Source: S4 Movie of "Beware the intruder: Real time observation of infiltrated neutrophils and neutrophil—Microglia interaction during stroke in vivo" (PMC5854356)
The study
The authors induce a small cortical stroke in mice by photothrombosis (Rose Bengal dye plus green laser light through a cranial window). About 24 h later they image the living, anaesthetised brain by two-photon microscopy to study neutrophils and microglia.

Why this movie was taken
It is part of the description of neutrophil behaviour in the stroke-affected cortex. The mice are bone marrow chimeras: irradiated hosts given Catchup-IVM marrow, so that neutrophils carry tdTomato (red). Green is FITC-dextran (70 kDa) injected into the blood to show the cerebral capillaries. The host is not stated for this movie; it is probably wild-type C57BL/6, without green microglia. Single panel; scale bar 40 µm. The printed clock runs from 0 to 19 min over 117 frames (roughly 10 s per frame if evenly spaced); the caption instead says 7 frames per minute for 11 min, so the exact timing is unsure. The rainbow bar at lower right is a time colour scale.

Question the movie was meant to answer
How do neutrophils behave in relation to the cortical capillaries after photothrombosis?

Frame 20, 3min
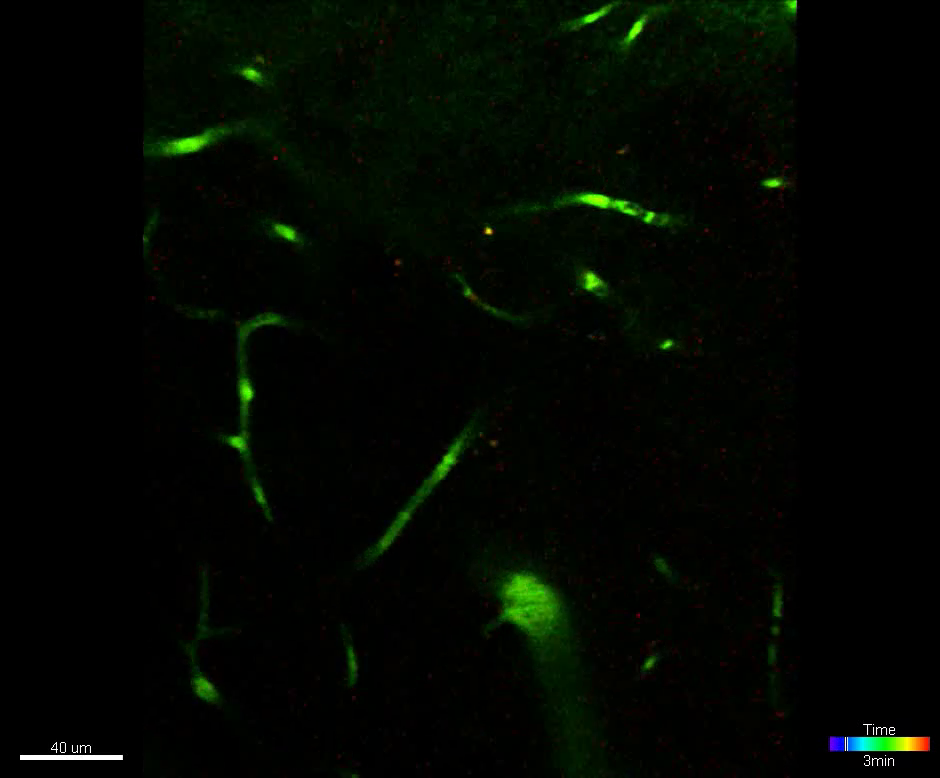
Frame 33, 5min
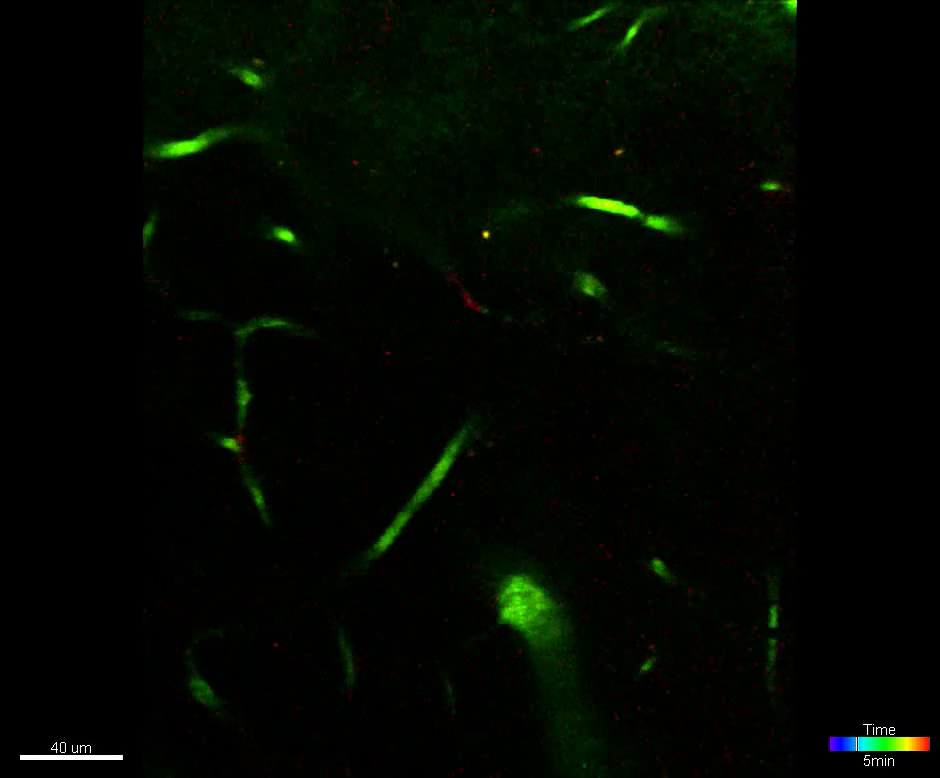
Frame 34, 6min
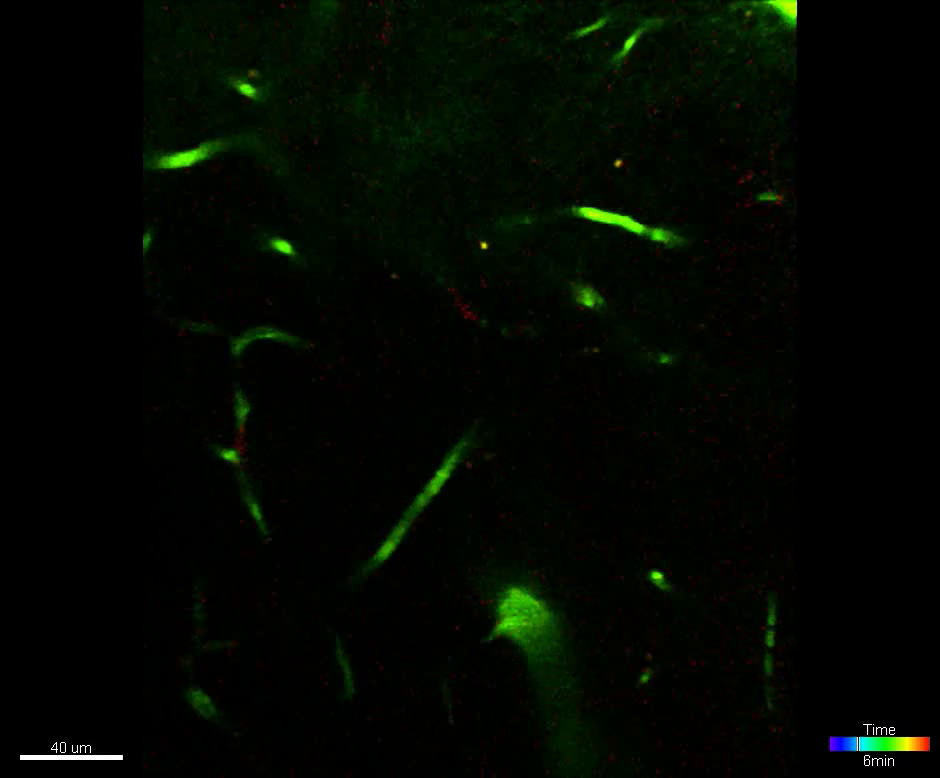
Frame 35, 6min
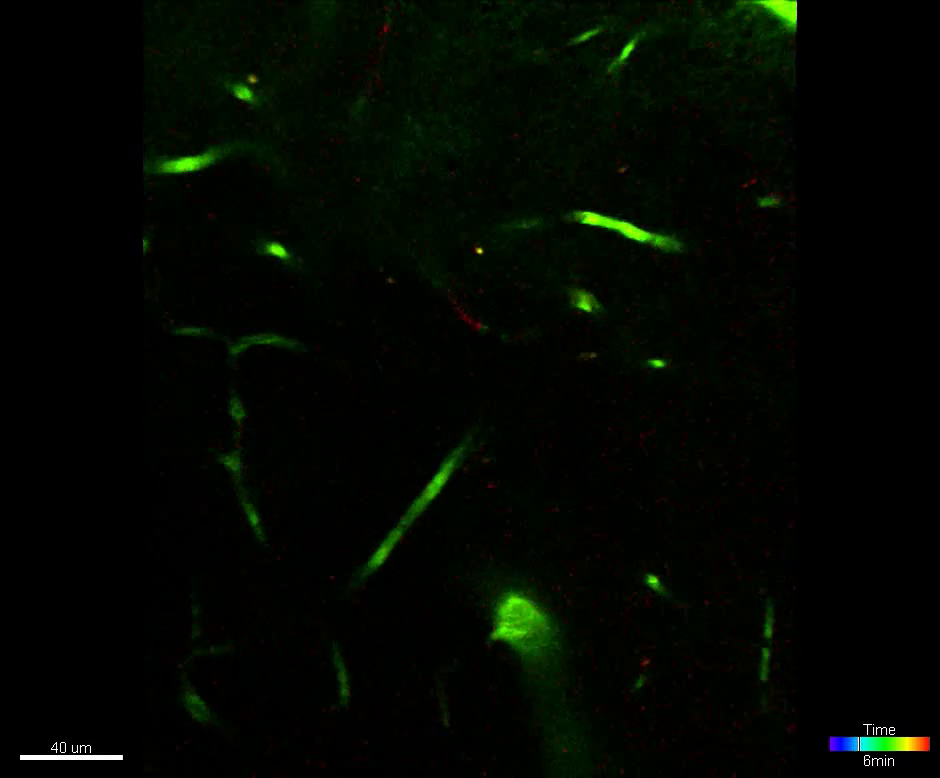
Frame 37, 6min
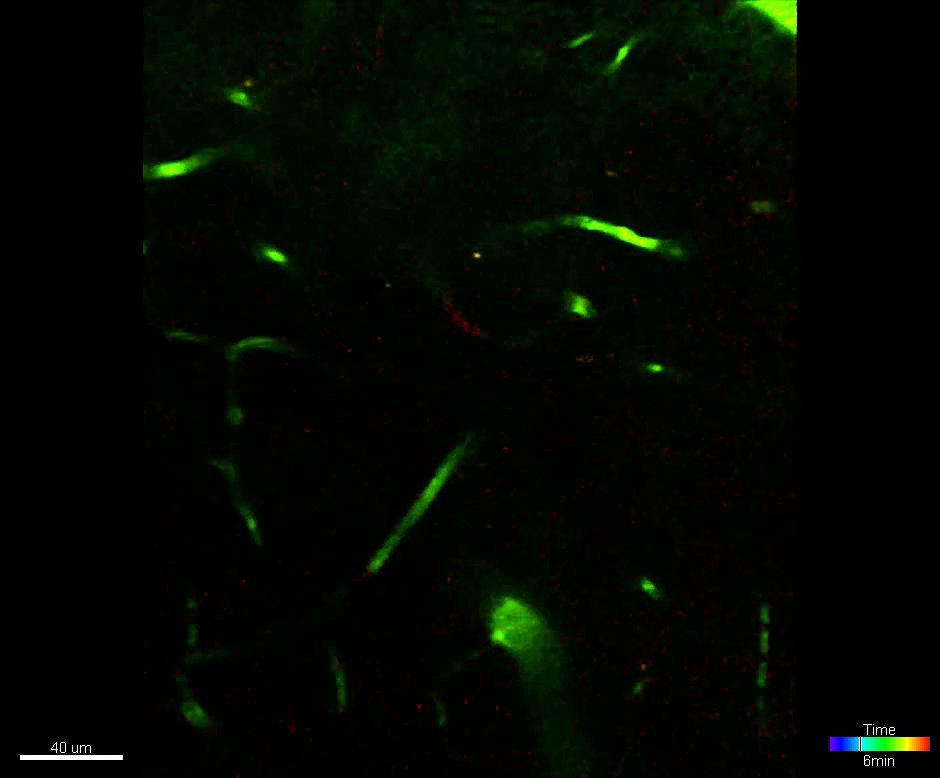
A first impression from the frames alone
A lumen-filling neutrophil creeps forward, holds for minutes, then reverses along the same capillary. Seen: one tdTomato body, stretched along the lumen, creeps down the limb to the floor, almost stops for several minutes, then backs up the limb past where it came from. FITC-dextran fills behind it in both directions. Both cell-plasma boundaries move, so focus alone does not explain it. The pace (about 5-6 µm/min by the printed clock) is compatible with crawling. Weak reversing flow would look the same, because a cell that fills the tube moves with its plasma. Inference: a neutrophil could patrol in both directions inside a capillary, or act as a slow valve between two vessels of nearly equal pressure. The reversal is clear; its cause is not.

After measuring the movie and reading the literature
A neutrophil plugging a brain capillary goes backwards
In one mouse brain a day after a small stroke, a white blood cell filling a hair-thin vessel moved forward, almost stopped for several minutes and then slid back the way it came together with a neighbouring unlabelled body; whether it crawled or was carried by reversing blood could not be tested.

Untested first: nothing in this file can separate crawling from being carried. There is no plasma tracer, integrin blockade, polarity label or z-stack, and none of the three other movies allowed a capillary neutrophil to be followed. What follows is one cell in one mouse.

Seen: a tdTomato neutrophil about 23 µm long fills a U-shaped cortical capillary. It moves down at about 6 µm/min, nearly stops around frames 50-70, and returns about 45 µm, beyond where it was first clearly seen. The return starts with a snap of nearly 20 µm/min and settles at 4-5. Plasma is excluded from the cell's stretch of lumen and refills behind it each way. Focus jumps at frames 19-22 and 33-37, but not by that much at the reversal, when vessels brighten and dim in different directions. Of three intravascular red cells that could be followed, two reversed: this one and, probably, one in the diagonal capillary; the third only advanced.

The first reader missed a companion. A dark, unlabelled body, probably a red cell, lies 5-6 µm below the neutrophil on both journeys and matches its speed in steady reverse. Cell and nearby blood thus move together, through flow or because the cell works as a piston.

Also seen: a second neutrophil sits at a nearby spot from frame 59 and is replaced by plasma at 75-78; the U cell's lower end lets go at 78-79. A faint link joins the two at frames 20-33, but continuity is unproven and this is one coincidence.

Measurements against flow: the U cell had slowed before the second neutrophil arrived; its upper end started back at 69-74, before the spot cleared; it stretched to 28.7 µm before the lower end released, as in a polarity switch; the dark body lagged in the snap; a further patch did not keep step until about frame 97. A cell stuck at one end and pulled by flow could also stretch.

I lean to passive carriage in slow, reversible flow (55%) over crawling (33%). 'Patrol' and 'valve' stay unproven.

The source paper says only that neutrophils plug capillaries or squeeze slowly through; no figure shows this sequence or plots capillary speed. The nearest paper opened shows back-and-forth neutrophil crawling in infected skin capillaries; stroke stalls and occasional cortical flow reversal are known from a review. What is left is a modest new case: the same behaviour in a post-stroke cortical capillary. Primary stall papers were not opened.

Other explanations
1) Active crawling with a polarity switch, the cell acting as a piston: about 33%. For: 4-6 µm/min is in crawling range; the new front moves first, the cell stretches 23 to 28.7 µm, then the old front lets go; the dark body lagging in the snap fits a cell moving by itself; back-and-forth capillary crawling is published in skin. Against: needs the dark body to be sucked along at constant gap and the neighbour event to be chance. A stuck end pulled by reversed flow would stretch likewise. 2) Focus or tissue movement as the whole explanation: about 5%. Jumps occur at 19-22 and 33-37, none of that size at 70-84; green changes differ in sign between vessels. No z-stack; a small z shift near frame 75, where the diagonal also dims, is not excluded. 3) One cell leaves and another enters the U: under 3%; red band continuous. 4) Pericyte constriction pushing the cell: about 4%, not measured.

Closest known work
Nearest opened: PMC4192594 (passages read): elongated, sausage-like neutrophils crawl back and forth in skin capillaries near S. aureus beads, with and against flow, integrin-dependent, with occlusion. Same: shape, lumen filling, reversal. Differs: skin, infection, not seen with sterile beads, mechanism tested. Left as new: the same back-and-forth in a cortical capillary after stroke, with a body moving along beside the cell. PMC13334891 (review, passages read): neutrophils cause most capillary stalls after stroke, and a table entry gives occasional reversal of red-cell flow in rat cortical capillaries (Kleinfeld 1998); the passages read do not describe a neutrophil going back. PMC8395146 (passages read): leukocytes plugging capillaries after subarachnoid haemorrhage, scored as static. PMC10495839, PMC10581236: search openings only. Primary stroke stall papers (El Amki 2020, Erdener 2021) were not opened.

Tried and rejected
Focus drift as the whole explanation. Cell swap in the U. Field-wide flow flip: diagonal reverses at about 51, U at about 70-78, top-left never. The second neutrophil's arrival as cause of the hold: the U cell had slowed before it came. Rigid column: orange patch out of step, dark body lags in the snap. Half-max red edge for the upper end too noisy, replaced by the green edge. First reverse-leg dark-body track jumped ridge, redone. Cell length before about 40 and after 90 not used (focus).

